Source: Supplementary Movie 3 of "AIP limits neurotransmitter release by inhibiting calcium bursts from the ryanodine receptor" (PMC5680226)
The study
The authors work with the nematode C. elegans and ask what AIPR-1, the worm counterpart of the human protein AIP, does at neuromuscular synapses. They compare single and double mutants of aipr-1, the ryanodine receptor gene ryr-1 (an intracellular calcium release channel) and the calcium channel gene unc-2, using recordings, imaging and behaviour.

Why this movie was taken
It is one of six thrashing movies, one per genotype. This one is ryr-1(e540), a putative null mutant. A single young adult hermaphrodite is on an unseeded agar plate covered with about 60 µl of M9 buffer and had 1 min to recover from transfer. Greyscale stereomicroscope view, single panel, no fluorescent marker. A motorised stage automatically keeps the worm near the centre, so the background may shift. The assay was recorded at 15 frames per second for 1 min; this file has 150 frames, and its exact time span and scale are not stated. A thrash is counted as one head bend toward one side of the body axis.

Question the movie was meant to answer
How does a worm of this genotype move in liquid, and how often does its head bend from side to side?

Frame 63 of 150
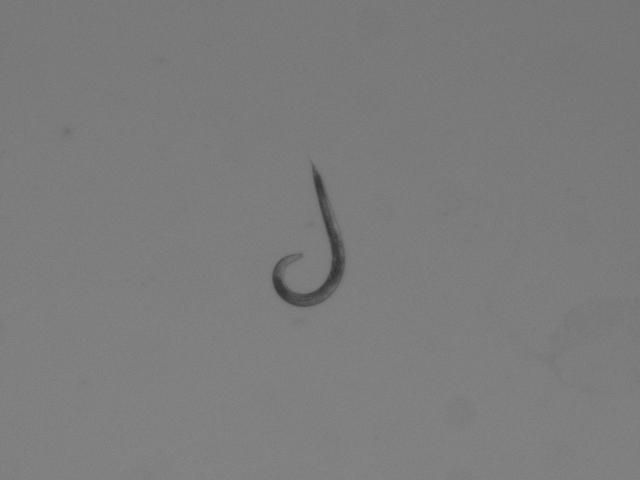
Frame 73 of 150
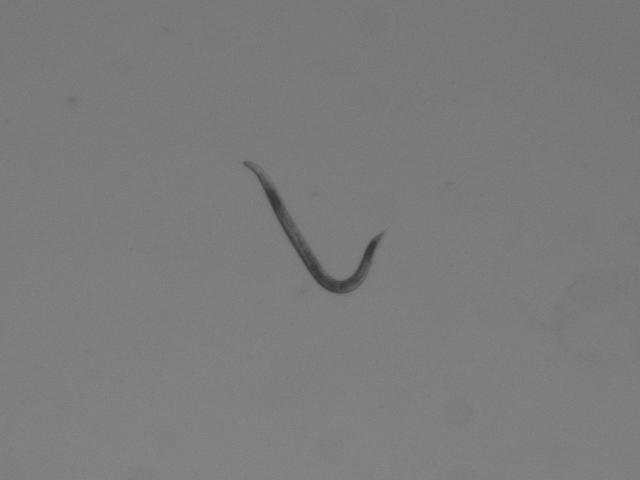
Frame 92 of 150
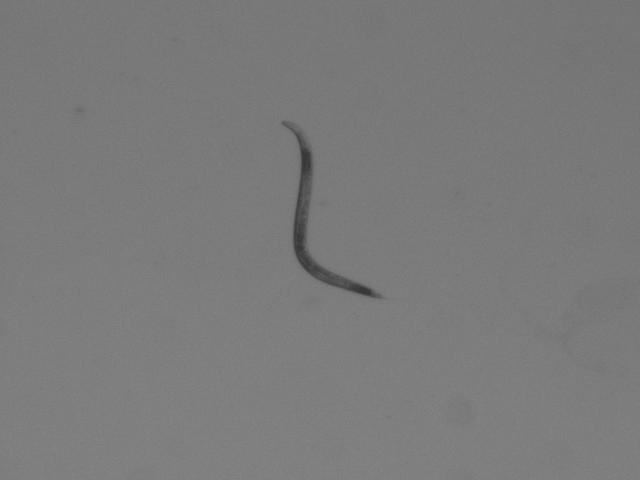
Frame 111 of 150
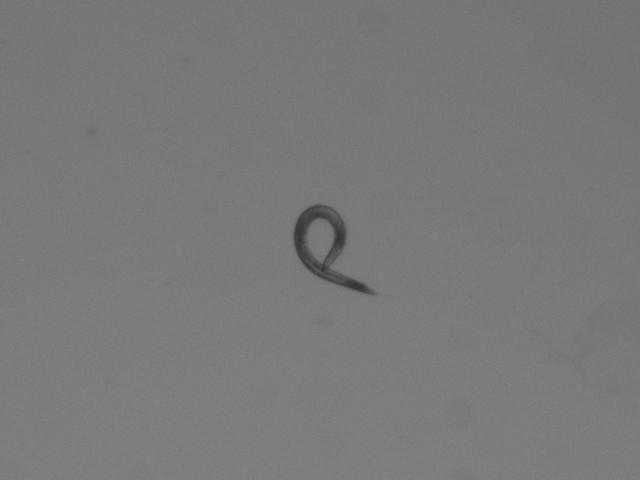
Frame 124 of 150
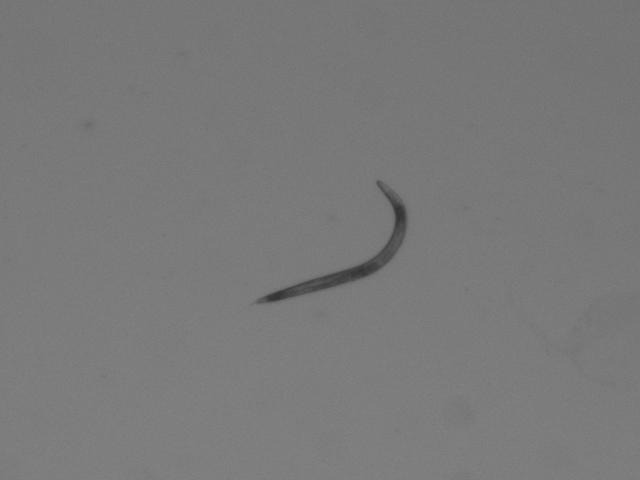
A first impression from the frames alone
Prolonged strokes last about two ordinary half-cycles, as if one opposing head swing were skipped. In the noted reversals (7, 16, 25, 34, 44, 54, 71, 79, 89, 99, 117, 126, 144), ordinary intervals are 8-10 frames and the three long ones are about 17, 18 and 18. None lies between. If each long stroke counts as two, 137 frames hold 15 half-cycles of about 9.1 frames, matching the ordinary rhythm. The twelfth stroke never closed on the body yet ended on the same schedule as the two that did, so self-contact is not needed to end a long stroke. Inference: the head oscillator may keep its clock while one switch to the other side fails, perhaps because weak release does not reach threshold, rather than a separate turn program of arbitrary length. In the contact sheets the nose curl is already looser by frames 64 and 107, near the time a reversal was due, but frame 137 is still curled, so the support is incomplete. Three events could match by chance, and reversal frames are uncertain by one or two.

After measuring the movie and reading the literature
Three deep swimming bends last nearly twice normal
In one slow-swimming mutant worm, three of twelve head strokes were deeper and lasted nearly twice as long as the others, and the two that could be scored turned the worm sharply, which fits ordinary deep turns better than a clock that skips one swing.

A worm lacking the ryanodine receptor swims slowly, bending its head to alternate sides. In this clip of about ten seconds it completes twelve strokes. Nine last 7-11 frames; three, starting near frames 54, 99 and 129, last about 18. I traced the body in every frame, fitting a body model where it crosses itself. The first reader's timing is right for the front of the body: the three ratios are 1.91, 2.06 and 1.92, and the third long stroke ends without closing on the body.

What counts against any firm claim comes first. This is one animal and three events. The ratio ranges from 1.27 to 2.14 with the measuring window and falls toward mid-body. None of the three other scorable movies shows a cluster at two half-cycles. No neural signal was recorded, and the ventral side is unknown.

The proposed mechanism also has a logical problem. If a left-right clock kept running and one opposing swing failed, the head would stay on one side for three half-cycles, about 28 frames, and resume in phase. Here each long stroke spans two half-cycles and the left-right phase jumps by half a cycle, three times of three. That follows from the durations themselves, but it excludes a clock that keeps phase. A toggle that misses one flip would survive. I found no consistent midpoint event for it: the nose is easing at 63, weak at 107, and still tightening at 135.

The three long strokes are the deepest of the twelve and all bend to one side. The two that can be scored reorient the body by 118 and 77 degrees, against a median of 12.5 for ordinary strokes. I therefore favour deep turns, a curvature pulse laid over the swimming wave, as described for crawling worms. A wild-type worm also coils once, with neighbouring strokes at 1.4-1.56 times its median.

Two results cut against that reading. Ordinary amplitude scaling predicts only 12-14 frames, so depth alone is insufficient. And in the other mutants most long strokes do not turn the worm: 8, 6 and 42 degrees in the double, at most 14 in aipr-1 unc-2. These may be a different class of stroke, which also weakens the double as proof against exact doubling. A threshold-switched oscillator fits them, and I cannot separate it from a turn pulse.

The paper plots only mean thrash rates. Whether weak transmitter release causes the long strokes is untested. One-minute recordings of many worms, with ventral side marked, would decide.

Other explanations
1. Left-right clock keeps running while one opposing swing fails (the reader's wording): about 3%. For: near-2x ratios in front windows. Against: masking one half-cycle would hold the head on one side for three half-cycles (about 28 frames) and keep phase; here it is two and phase jumps by half a cycle in 3 of 3.
2. Toggle clock (a timing signal each half-cycle flips side; one flip missed): about 10%. For: predicts two half-cycles and the phase jump; front-window crossings stay near the half-cycle grid (residuals 0 to -0.36); the nose eases near 63 and 107. Against: ratio depends on body position; midpoint easing absent in the third; only three events. The double's 1.40-1.55 argues against exact doubling in a related genotype, but those strokes may be another class.
3. Threshold-switched oscillator that switches late: about 20%. For: duration follows depth in 4 of 4 movies (r 0.94, 0.90, 0.73, 0.82), including long strokes that do not turn the worm. Against: duration exceeds the ordinary amplitude trend; third stroke hesitates early (3-15% bend -29 at 128, -13 at 130, -83 at 138). It overlaps with the turn reading and was not separated from it.
4. Dropped frames, stage motion or fit error: under 2% for the long strokes, which are visible by eye.
5. Self-contact holds the head: cannot explain stroke 3; might add to 1 and 2.

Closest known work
PMC5030097 (opened, passages) is nearest: coiled turns in C. elegans are body-wave dynamics plus a head-curvature pulse; omega and delta turns differ mainly in pulse size. Same: deep, self-touching, reorienting strokes. Differs: crawling on agar, not swimming, no ryr-1 mutant; the passages read do not compare turn length with the half-cycle.
PMC8560089 (opened, passages): head rhythm as a threshold-switched relaxation oscillator. Differs: no spontaneous doubled strokes in the passages read.
PMC7644089, PMC8990320 (ryanodine receptor mutants; not opened, listing only): no stroke-interval claim in the openings shown.
PMC5680226 (source, passages).
Left as new: only the stroke timing of deep turns in one swimming ryr-1 worm.

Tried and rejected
Plain skeletons failed on self-crossing frames, so a body model was fitted; two scripts returned no output. The 3-15% nose angle was not used for coil frames because the fit slides along the body; the apparent nose reversal at 110-112 is not trusted. Frame loss, repeats, stage motion and self-contact rejected as general causes. The phase jump was dropped as independent evidence for turns, since any 2x stroke gives it; it only excludes the phase-keeping clock. The double mutant was weakened as a counter-example after a check. Ventral side not attempted. My aipr-1 unc-2 rate (247/min) exceeds the Fig. 4c mean (about 155), so that movie is used loosely.

